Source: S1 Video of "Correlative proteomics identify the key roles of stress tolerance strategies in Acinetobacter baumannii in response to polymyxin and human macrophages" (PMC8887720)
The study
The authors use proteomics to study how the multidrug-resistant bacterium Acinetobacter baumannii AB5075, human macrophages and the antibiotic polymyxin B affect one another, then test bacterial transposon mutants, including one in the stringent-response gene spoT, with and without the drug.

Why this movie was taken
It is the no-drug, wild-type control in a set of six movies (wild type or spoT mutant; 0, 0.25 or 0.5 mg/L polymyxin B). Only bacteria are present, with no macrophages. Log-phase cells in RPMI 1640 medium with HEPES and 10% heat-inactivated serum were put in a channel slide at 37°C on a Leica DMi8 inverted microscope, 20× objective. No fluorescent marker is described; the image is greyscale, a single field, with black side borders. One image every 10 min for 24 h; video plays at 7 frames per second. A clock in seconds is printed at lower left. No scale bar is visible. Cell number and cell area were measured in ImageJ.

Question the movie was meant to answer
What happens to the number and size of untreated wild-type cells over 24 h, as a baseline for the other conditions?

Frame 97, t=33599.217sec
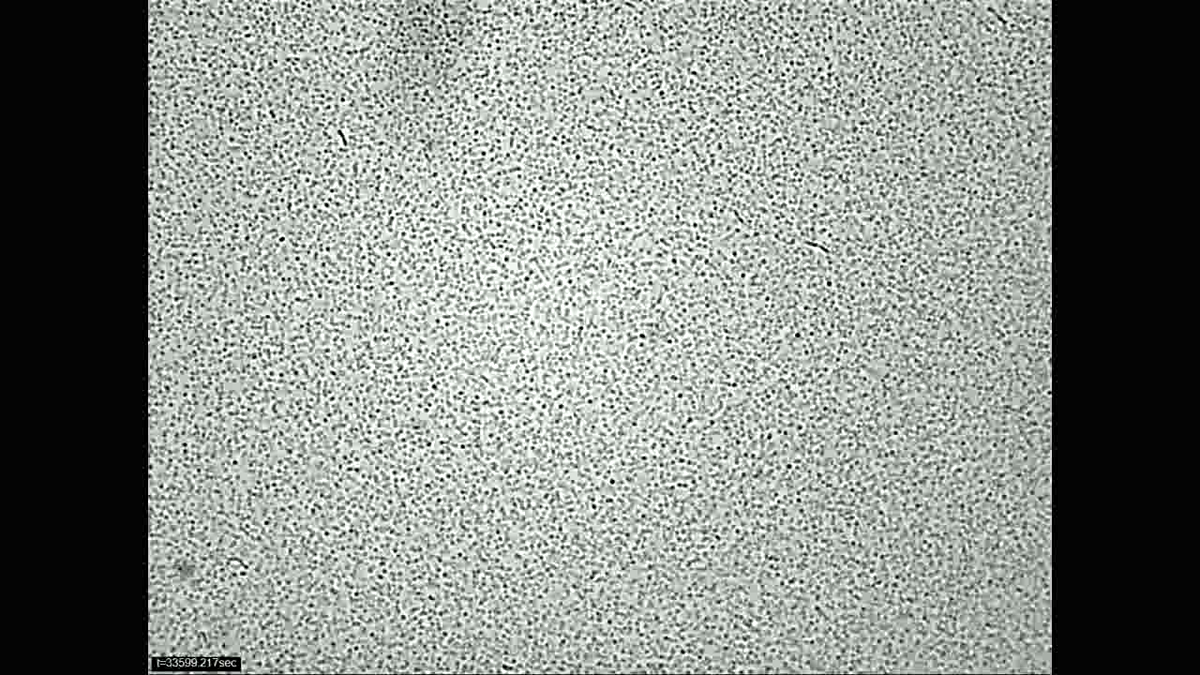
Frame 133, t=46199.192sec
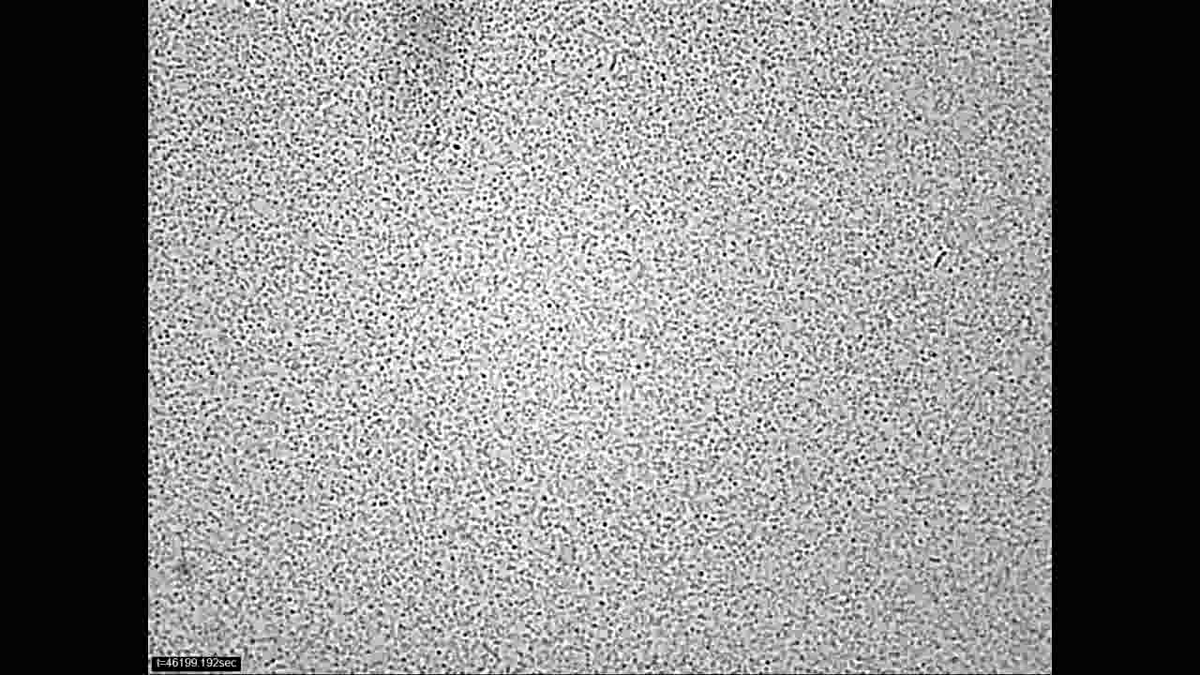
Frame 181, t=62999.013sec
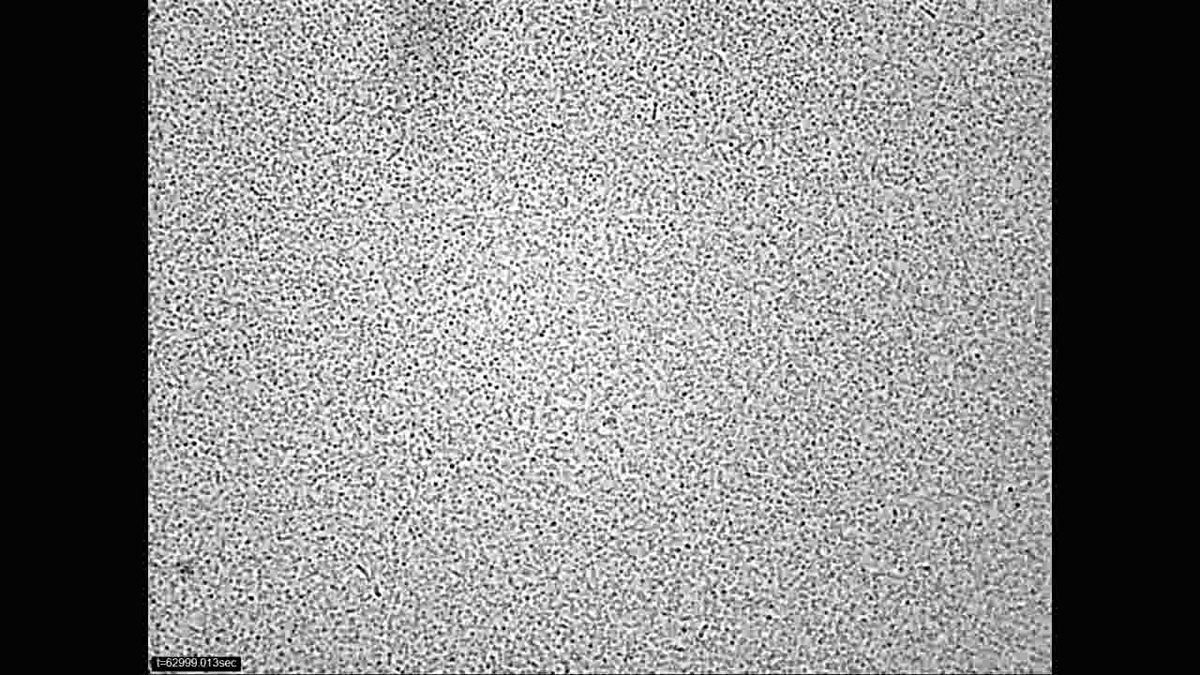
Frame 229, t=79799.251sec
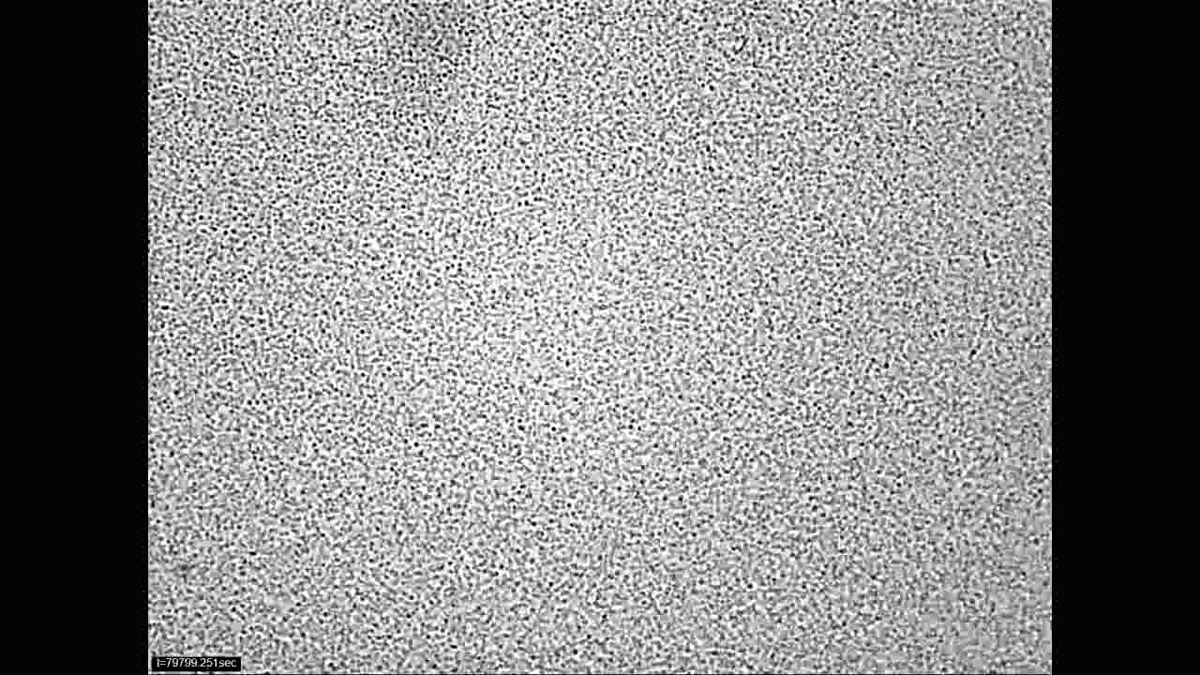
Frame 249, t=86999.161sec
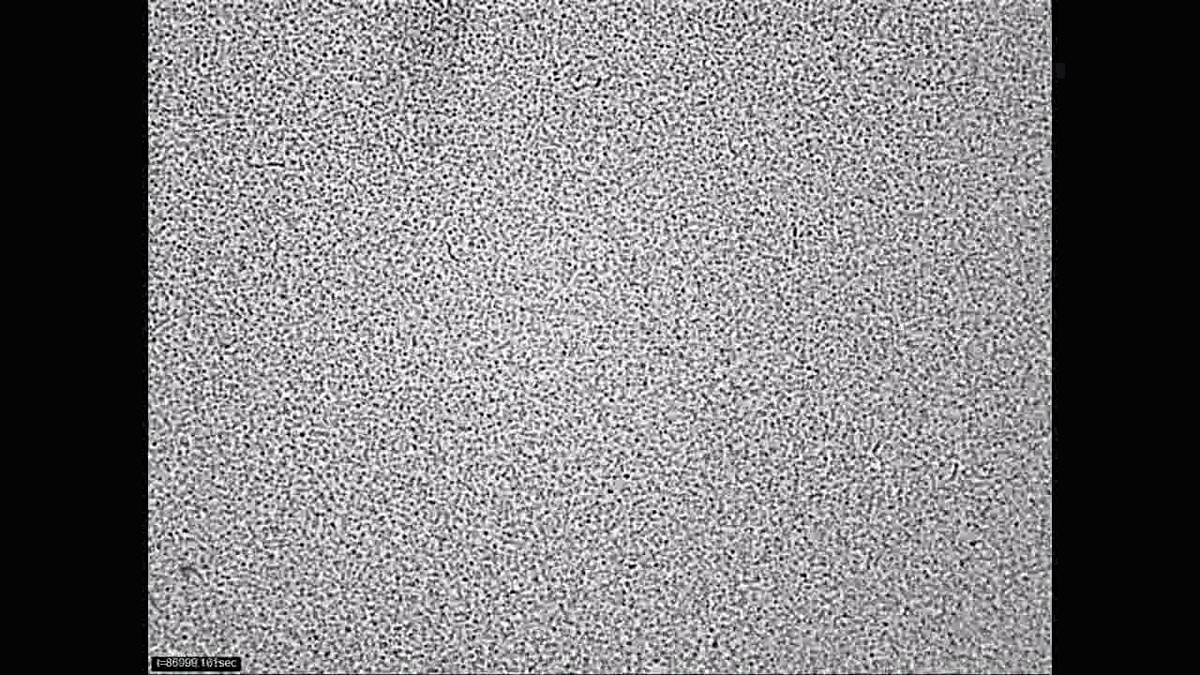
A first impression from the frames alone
Rare long, flexible cells persist undivided through the plateau of an untreated wild-type population. Seen: among thousands of dots and short rods, a few thin profiles several times the usual length recur (clear around frames 78, 93-100, 107-133, 142-163, 178 and 249). They turn and bend between images, and the notes follow one for more than three hours without division. Established: long cells come from failed septation or failed daughter separation, and filamentation is reported for AB5075 lacking (p)ppGpp. Inference: a small minority in a drug-free wild type may have low alarmone, a blocked septum, DNA damage, or unseparated chains. The spoT comparison needs this background rate, and mean cell area would hide it.

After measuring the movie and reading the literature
A few long bacteria persist without drug
In one movie of an untreated, crowded Acinetobacter baumannii culture, about two long objects are seen per image among some seven to nine thousand visible cells, and one of them appears to drift for about 14 hours without visibly growing or dividing, while the whole visible population is hardly growing either.

What is missing comes first: no stain shows septa, nothing shows whether the long objects are alive or can divide again, and the cause is untested. Only one of twelve spots is available for this condition.

What is seen: in the crowded untreated wild-type field, a few thin dark rods are about three to four times longer than their neighbours, with the width and halo of a bacterium. A line detector finds 1.35-1.7 per image at a score that inverted images never reach. It recovered 17-18 of 18 artificial 18-pixel rods at ten time points, using a slightly lower score and one chosen darkness. Against 6,700-8,800 visible cells this is about two per ten thousand, from few distinct objects.

Persistence is secure for less than the first reader implied. Of 15 tracks of five or more images, shuffling time produces eight on average, and only two (37 and 27 images) exceed the longest of 200 shuffles, 20. They overlap at frames 188-193 and probably follow one object; detections joined by eye take it back to frame 104, about 14 hours. Its length stays at 18 pixels, roughly 7 micrometres on an inferred scale. Four other tracks lengthen slightly, without significance. The rods turn freely but are mostly straight, so flexing is weakly supported.

The biology is probably ordinary. Fig 5 shows the whole culture near plateau, from about 9,000 to 11,700 between 4 and 24 h, so an undivided long cell needs no special block. Log phase supplies long shapes, mostly beaded chains, but these fall to zero or one per image by frames 27-46, and no plateau rod was traced to one. The best-followed object is smoother than those chains (dip 0.35 against 0.53), another less so (0.47); filament or chain cannot be settled.

Other movies give mixed support: the untreated spoT mutant has tracks of 13, 10 and 9 images above its control, whereas wild type at 0.25 mg/L has none. This gives no evidence for an alarmone cause.

The paper reports mean cell areas and plots counts; its wider spread at 24 h cannot come from two cells in ten thousand. The nearest work opened describes AB5075 relA filaments in stationary phase; drug- and damage-induced filaments are also known. What remains is a rough wild-type background rate and one long-lived object. Membrane and DNA staining, then fresh medium, would decide.

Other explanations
(1) Chance alignment of short cells: against, two tracks beyond all 200 shuffles and 0 null hits >62; for, 13 of 15 tracks do not exceed the shuffle maximum. ~3% for the main object, much higher for single unlinked hits. (2) Fibre, debris or dead filament: against, cell-like width and halo; for, no growth, no viability marker, no traced parent; ~8%. (3) Compression or repeated frames: duplicates removed, object moves and turns; <2%. (4) Low (p)ppGpp: untested; the untreated spoT movie has a few long objects without a clear excess, but spoT loss need not lower (p)ppGpp and that movie has lower contrast; ~5%. (5) DNA damage with a DdrR- or AciT-type block: literature only, no test here; ~20% as the trigger. (6) Unseparated chain: ~30% for any given object.

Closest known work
Nearest, opened at passages: PMC12742793: AB5075 delta-relA and delta-relA delta-spoT show heterogeneous filamentation overnight in LB, medians 2.82 and 2.51 um, WT 2.12 um; it cites earlier elongated delta-relA cells in stationary phase. Same: strain, stationary phase, part of the population. Differs: mutants, fixed time, no tracking. Left as new: only a rough rate of long objects in untreated wild type and one object's apparent 14-h persistence. Also opened at passages: PMC13689564, DdrR inhibits division after DNA damage in ATCC 17978, umuDAb mutants filament without damage; PMC8316044, AB5075 elongates 5-10x under ciprofloxacin, needing aciT. Opened but no relevant passage on untreated filaments: PMC13595966. Abstract openings only: PMC6703425, stationary-phase wild-type Caulobacter subpopulation forms viable filaments; PMC8583241, dksA mutant filamentous; PMC2994835, heterogeneous SOS expression in E. coli.

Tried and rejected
First detector gave no output, replaced. Treating all tracks of 5 or more images as meaningful: rejected, shuffling gives 8.1 against 15. Growth of plateau filaments: no trend in the two main tracks; small non-significant rises in four others. Late fall in the untreated spoT movie to 0-0.1 hits per image: not claimed, since its sensitivity was not tested by injection. Repeat in WT 0.25 regrowth: no tracks above shuffle. Long and swollen chains in WT + drug movies: not comparable with an untreated plateau. Right/upper-side clustering: not tested; a few objects seen repeatedly would give it. Not possible here: septum or membrane stain, viability, regrowth, other eleven spots.

